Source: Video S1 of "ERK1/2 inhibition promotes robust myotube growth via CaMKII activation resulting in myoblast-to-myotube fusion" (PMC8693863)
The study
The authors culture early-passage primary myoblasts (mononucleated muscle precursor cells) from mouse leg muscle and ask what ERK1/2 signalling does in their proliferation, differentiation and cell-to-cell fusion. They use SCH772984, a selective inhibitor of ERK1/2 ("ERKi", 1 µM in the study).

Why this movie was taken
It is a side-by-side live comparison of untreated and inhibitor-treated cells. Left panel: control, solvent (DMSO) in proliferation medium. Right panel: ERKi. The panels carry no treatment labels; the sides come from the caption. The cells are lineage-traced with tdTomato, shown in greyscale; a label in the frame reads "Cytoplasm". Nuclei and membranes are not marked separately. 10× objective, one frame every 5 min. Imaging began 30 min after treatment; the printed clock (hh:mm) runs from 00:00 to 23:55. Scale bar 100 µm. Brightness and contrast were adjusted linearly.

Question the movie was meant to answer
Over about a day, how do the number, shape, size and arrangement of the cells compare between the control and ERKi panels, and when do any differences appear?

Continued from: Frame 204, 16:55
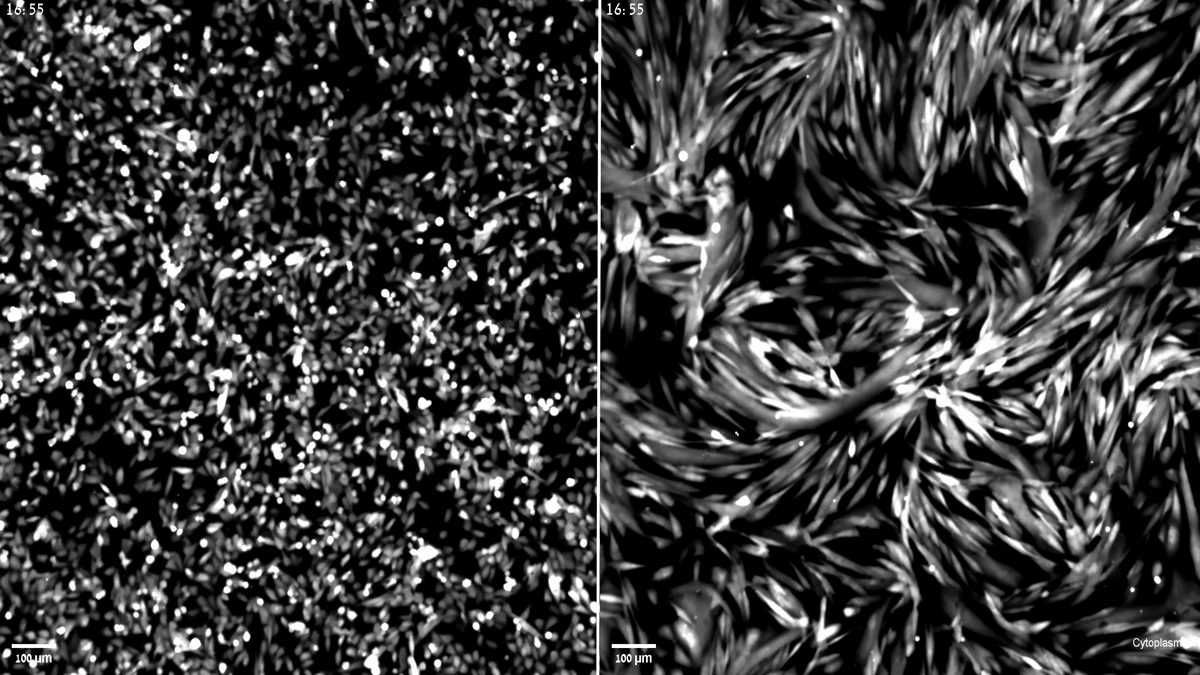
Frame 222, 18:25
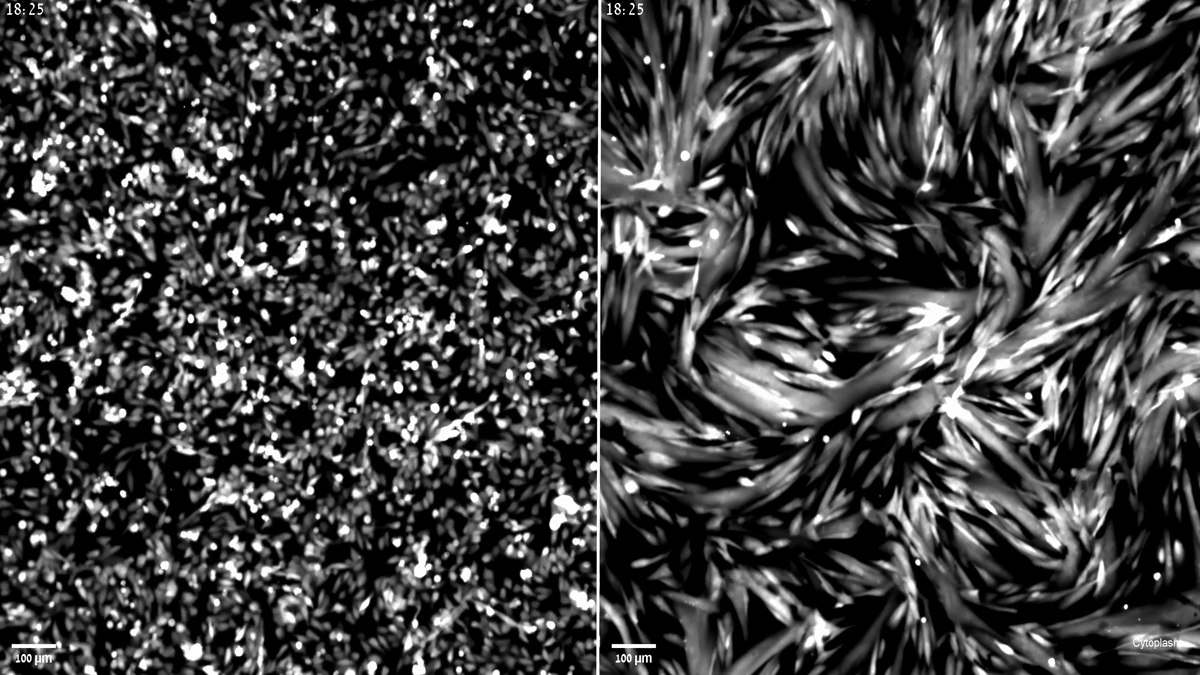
The ERKi cells are probably moving from isolated fusions to fusion at many sites, with myotubes thickening as well as multiplying. Along the lower rim of the central whorl, packed spindles give way from about 17:40 to broad, pale, smooth-edged bodies, several spindle widths across by 18:25. The pale crescent on the bare area's border, still split lengthwise at 16:55, closes up with the spindles beside it and by about 17:40 to 18:25 is a single hooked tube. The sharply bordered tube beside the hub is now hard to separate from similar pale bodies around it, so it may have fused with neighbours or simply been overlapped.

Existing myotubes probably recruit adjacent aligned myoblasts, giving growth beside earlier fusion sites, but tdTomato shows neither membrane opening nor nuclear number. The brighter, compact spindles still lying between the pale bodies are probably unfused cells. The main arcs hold, so the architecture is largely retained as its cells merge.

The controls still reshuffle as short, unaligned cells with many rounded ones. Some gather into irregular clumps, one at the culture's edge lasting throughout, yet none becomes a smooth tube: crowding and contact alone are not enough here.

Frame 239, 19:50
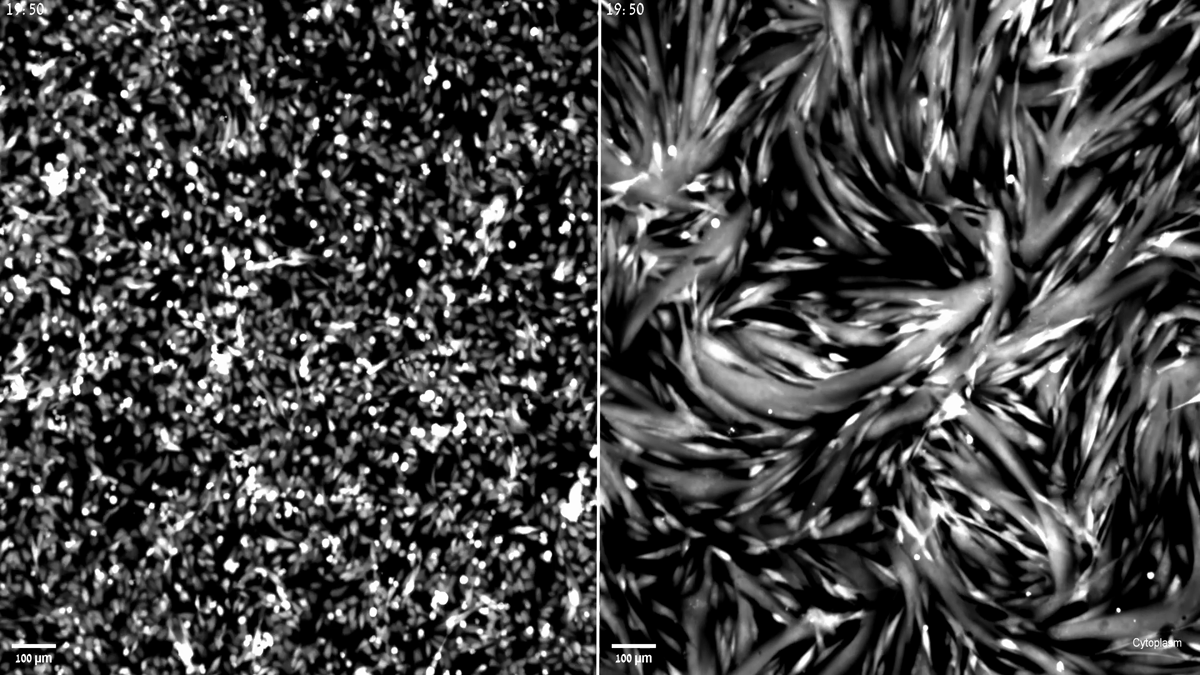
The ERKi cells are probably joining neighbouring myotubes and spindles into larger syncytia. Along the lower rim of the central whorl, the broad pale bodies become a nearly continuous, smooth curved band, several hundred micrometres long, reaching the base of the hooked tube by 19:50. The bright, packed cells on that side of the hub give way to even, pale cytoplasm, mostly after about 19:10. Fusion into the tube would spread their tdTomato through a larger, flatter volume, though cells moving away or flattening could look similar. Whether the tubes that meet share cytoplasm cannot be told without membranes.

A second site develops toward one edge, where strands that bridged gaps are replaced by an oblique tube and broad, smooth bodies fan from the old clump. The fan sits where that clump had gathered by about 09:35, so this pile-up, too, marked a later fusion site. Many spindles remain unfused, especially within the lower whorl, so growth is uneven while the main architecture holds.

The controls remain dense, short and unaligned. One elongated clump keeps its place for over an hour, then shortens and breaks into rounded cells. Another, at the culture's edge, doubles in size when two clumps meet at about 18:35 and then holds together, but stays a lumpy mass. Contact among controls can therefore last without giving a tube.

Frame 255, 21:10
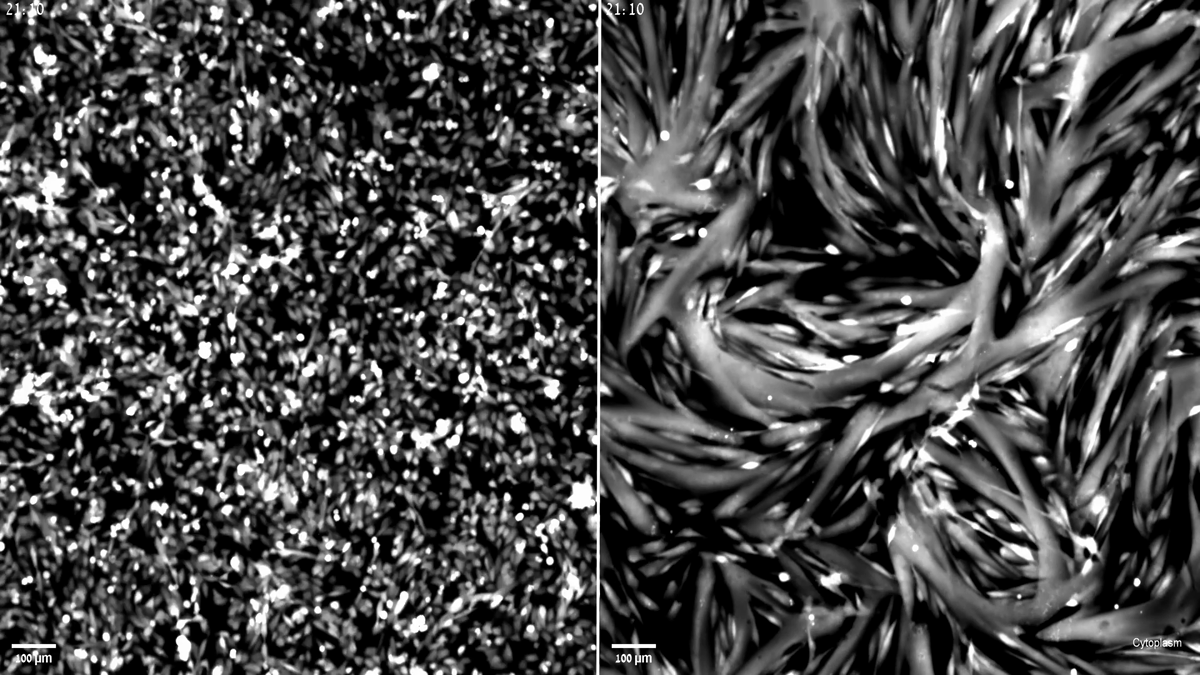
The ERKi cells are probably in a rapid growth phase, with myotubes absorbing aligned spindles and merging with one another. The lower whorl, which at 19:50 had one smooth tube along its flank and otherwise mostly spindles, gains a broad, smooth pale rim. Its far side thickens through the interval, and the bright, irregular cells at its near side give way to an even body from about 20:45. The old clump toward the edge likewise becomes a smooth fan with only a few compact bright cells left on it. The hooked tube now runs visually into the broad bands at the hub, though overlap could look the same.

Bright, compact cells at the hub dwindle to a thin beaded strand, which fits fusion using up the local supply of partners, though some may have moved away or died. Whorl interiors still hold spindles. The arcs keep their places, so fusion largely preserves the earlier alignment.

The controls remain crowded, short and unaligned. The bulky clump at the culture's edge persists for the whole interval, and a second gathers cells and puts out strands, but both stay lumpy, suggesting piled cells rather than myotubes.

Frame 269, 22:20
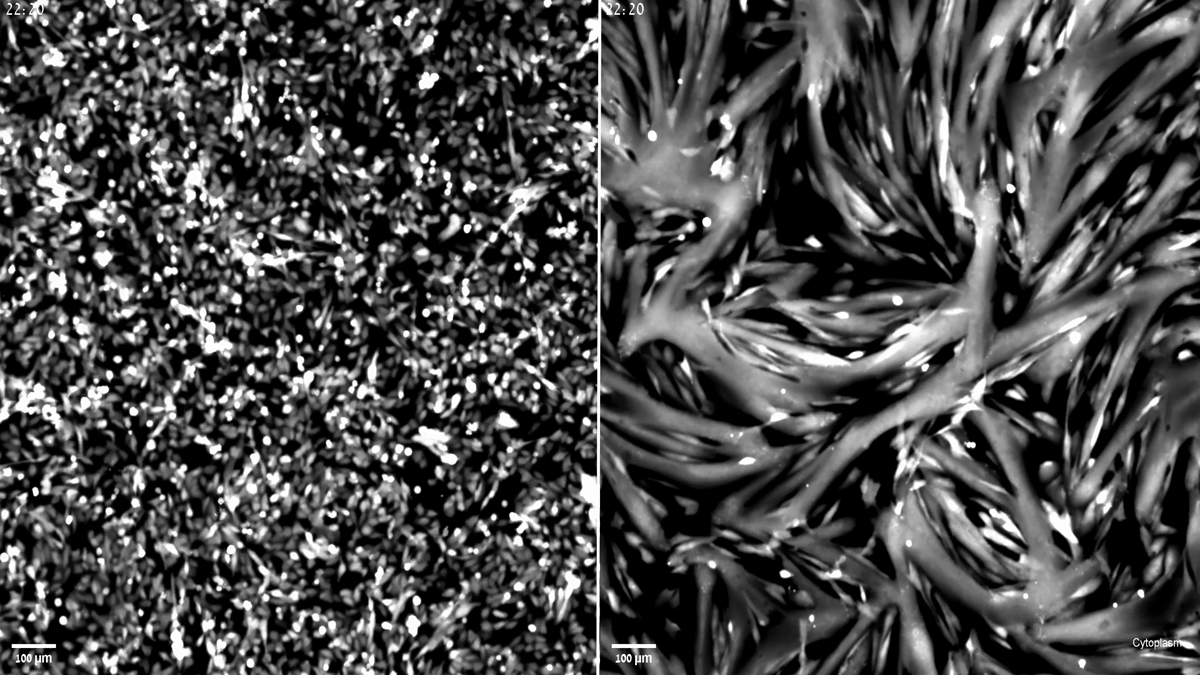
The ERKi myotubes are probably now fusing with one another as well as with single cells, turning separate tubes into a branched network. Toward one edge, two tubes that met at an angle at 21:10 broaden into a smooth, star-shaped junction from about 21:45, and the old clump's fan spreads into a wide pale sheet that one of these tubes now joins to the junction. Even tdTomato with no visible seam favours shared cytoplasm, though flattened, overlapping tubes remain possible. Through the hub, the diagonal band is now smooth and nearly continuous for roughly a millimetre, perhaps several tubes end to end.

The lower whorl's far rim also smooths. The bright, irregular cells beside it are not yet absorbed: they draw together by 22:20 into one compact, bright spindle-shaped body lying against the tube. Compact spindles persist inside the whorl too, so some cells have not fused despite close contact with myotubes. The main arcs still hold.

The controls remain dense, short and unaligned. A few clumps persist for most of the interval, one drawn into a thin strand, but they stay lumpy and form no tube.

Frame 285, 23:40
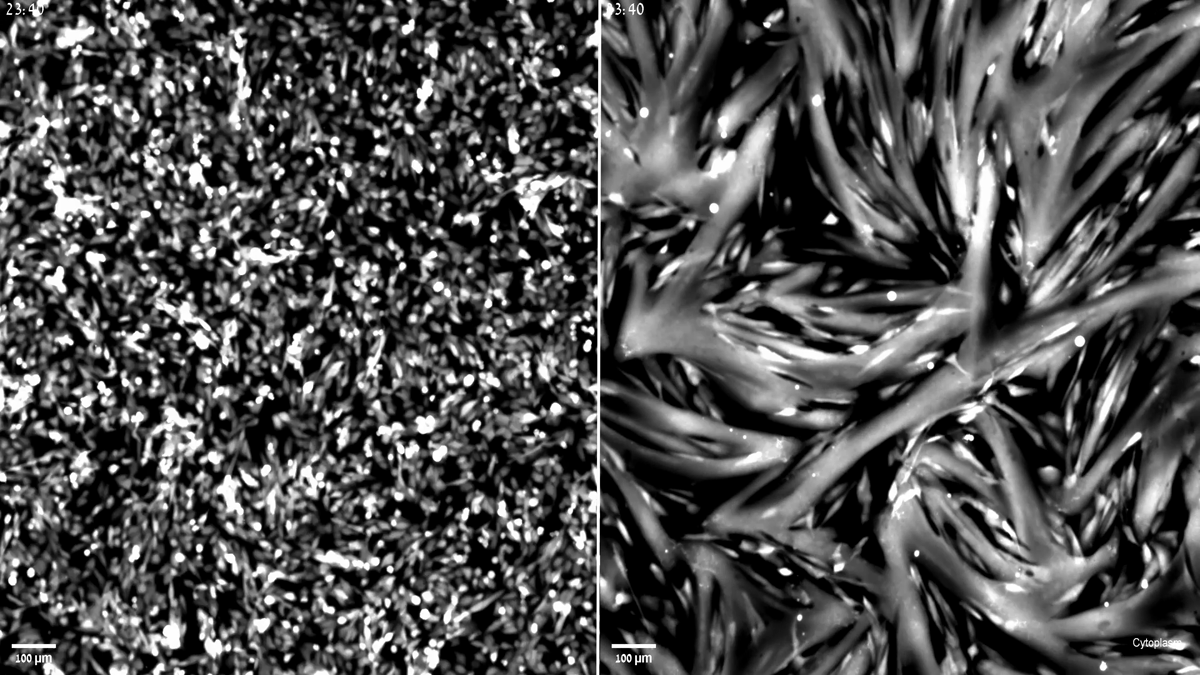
The ERKi myotubes are probably consolidating, with fusion continuing but the network now changing more slowly. The long tube through the hub becomes smoother and more sharply bordered, and cell-free gaps open along its flanks. This fits tubes absorbing or displacing neighbouring spindles and tightening under cytoskeletal tension between adherent ends. The hooked tube still crosses it as a distinct arm, and a thin line remains near their meeting point at 23:40, so some apparent junctions may be overlaps rather than shared cytoplasm. The star-shaped junction holds, but its link to the old clump's sheet gives way: from about 22:50 the connecting tube thins into streaks, and by 23:15 its smooth end stops short of the junction. The two sites were therefore overlapping or only weakly joined, or the bridge has torn under tension.

The bright body beside the lower whorl breaks into paler spindles by about 23:00 and is gone by 23:40, perhaps by fusion or spreading, while compact spindles persist nearby. After a day, conversion is therefore extensive but incomplete.

The controls remain dense, short and unaligned. The bulky edge clump, intact since about 18:35, breaks up or leaves the field from about 23:00; another stays branched and lumpy throughout. Even this crowded, they form no recognisable myotubes while ERK signalling is left intact.

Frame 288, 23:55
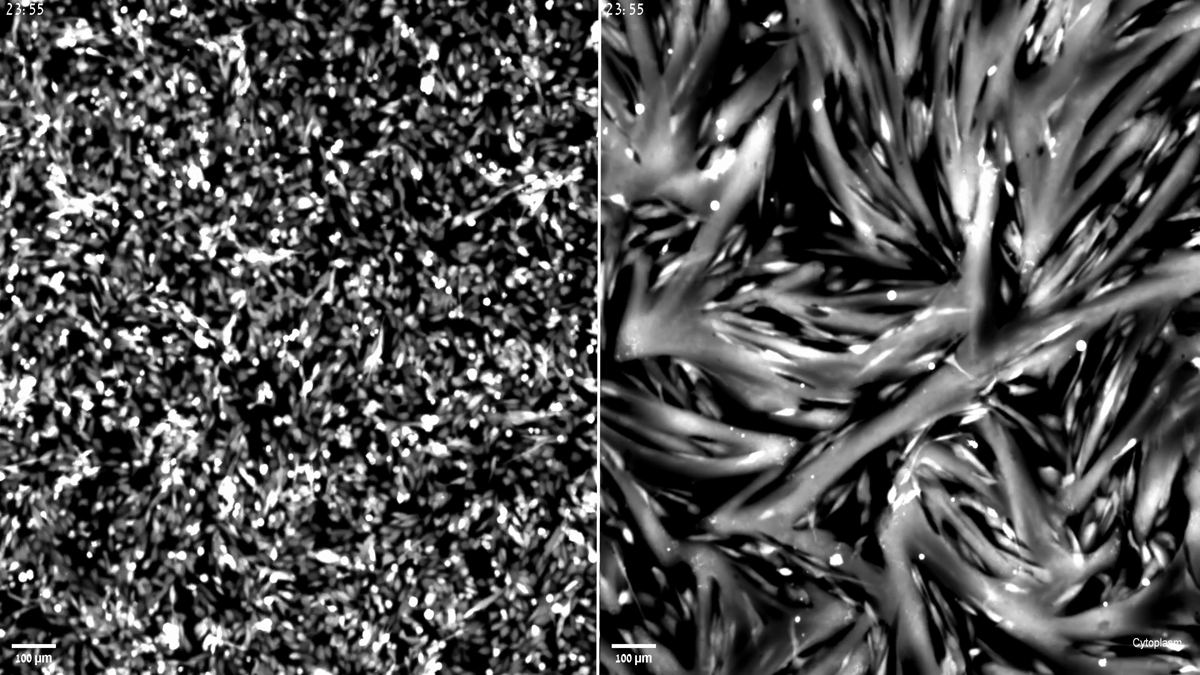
The ERKi myotube network barely changes over these last 15 minutes. The long tube through the hub, the hooked arm crossing it and the star-shaped junction all keep their places, with only slight shifts among the small cells beside them. The thin line where the arm meets the tube also persists, so whether they share cytoplasm stays unresolved. Compact spindles within the lower whorl remain unfused.

The controls still exchange neighbours within minutes. The branched clump puts out thin processes, but it stays lumpy and forms no smooth tube.

Over the day, blocking ERK took myoblasts in rich medium through slower crawling and elongation (by about 3 hours), alignment (6 to 9, spreading until about 14) and probable fusion (from about 13 to 15), then growth into a network. This fits ERK1/2 activity restraining differentiation and fusion. Distinguishable control cells more than doubled, consistent with proliferation. Treated ones rose only about 1.4-fold before tubes appeared and then declined as tubes spread, which fits reduced division followed by fusion; cell-cycle exit itself cannot be judged without nuclei.

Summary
Myoblasts either keep proliferating or differentiate and fuse, and in other work growth-factor signalling through ERK1/2 favours proliferation. In this movie, controls in rich medium stayed small, motile and unaligned all day. They more than doubled in number, consistent with division, and formed only lumpy clumps: most were passing, one lasted over four hours, and none became a tube.

ERKi cells began alike in shape and density but crawled somewhat more slowly. More were spindle-shaped by 03:00; by 06:00 they were longer, moved half as far as controls, and were starting to line up with immediate neighbours. Streams linked from about 07:30 to 12:40 into arcs hundreds of micrometres long around a hub, which then largely kept their places. Some early bright foci scattered, but two marked sites where tubes later formed. A smooth pale body appeared at one from about 13:15 and was a recognisable, probably multinucleated tube by 15:35. Tubes multiplied and thickened by 18:25, then grew and joined into a network by 22:20; one bridge within it gave way by 23:15. Alignment probably provided the lasting contact fusion needs, while tubes absorbed neighbouring spindles. Fusion, differentiation and cell-cycle exit are inferred, because tdTomato marks only cytoplasm.

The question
The movie answers it clearly for shape, size and arrangement, and partly for number. At 00:00 the populations match. ERKi cells lengthen modestly by 03:00, are larger and aligned with their nearest neighbours by 06:00, and form streams at 09:00 and 10:50 while controls remain short and disordered. At 15:35 the first broad tubes lie among spindles; at 21:10 and 23:55 tubes dominate, with some spindles left between them. Distinguishable control cells rise about 1.5-fold by 09:00 and 2.4-fold by 23:55, an underestimate because they overlap. Treated ones rise about 1.3-fold by 09:00, level off near 1.4-fold at 14:15 to 15:35, then fall by nearly a third as tubes spread. Fewer rounded cells from 06:00 also suggests less division. Total tdTomato still climbs about as much as in controls on the displayed scale, so treated cells probably keep growing while dividing less. After about 15:00 treated number cannot be judged without nuclei. One field per condition gives no measure of variability.

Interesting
1. Probable fusion accelerates: isolated tubes at 15:35 become a network by 22:20, and separate treated cells are lost about twice as fast after 21:10 as before. Myotubes may recruit myoblasts better than myoblasts recruit each other, possibly through a separate growth signal. Moderately confident; rising fusogen levels could also explain it, and some cells may be hidden or dead. Test: mark nuclei and membranes, classify each fusion by partner, and mix two colours of cells.

2. Compact spindles persist in the lower whorl beside myotubes at 23:55. They could be late differentiators, reserve-like cells or fusion-incompetent cells. Sure that they persist as a group, unsure why; individuals were not tracked. Test: stain for Pax7, myogenin and myomaker, and image longer.

3. Slowing, elongation and alignment precede recognisable tubes by many hours, and early tubes arise where streams converge. In other primary myoblasts, fusion concentrates near comet-shaped defects in the alignment (PMC13594122), so order may set where as well as how tubes form. Confident in the sequence, not in causation. Test: block fusion by deleting myomaker and see whether alignment survives; impose or disrupt alignment with patterned substrates.

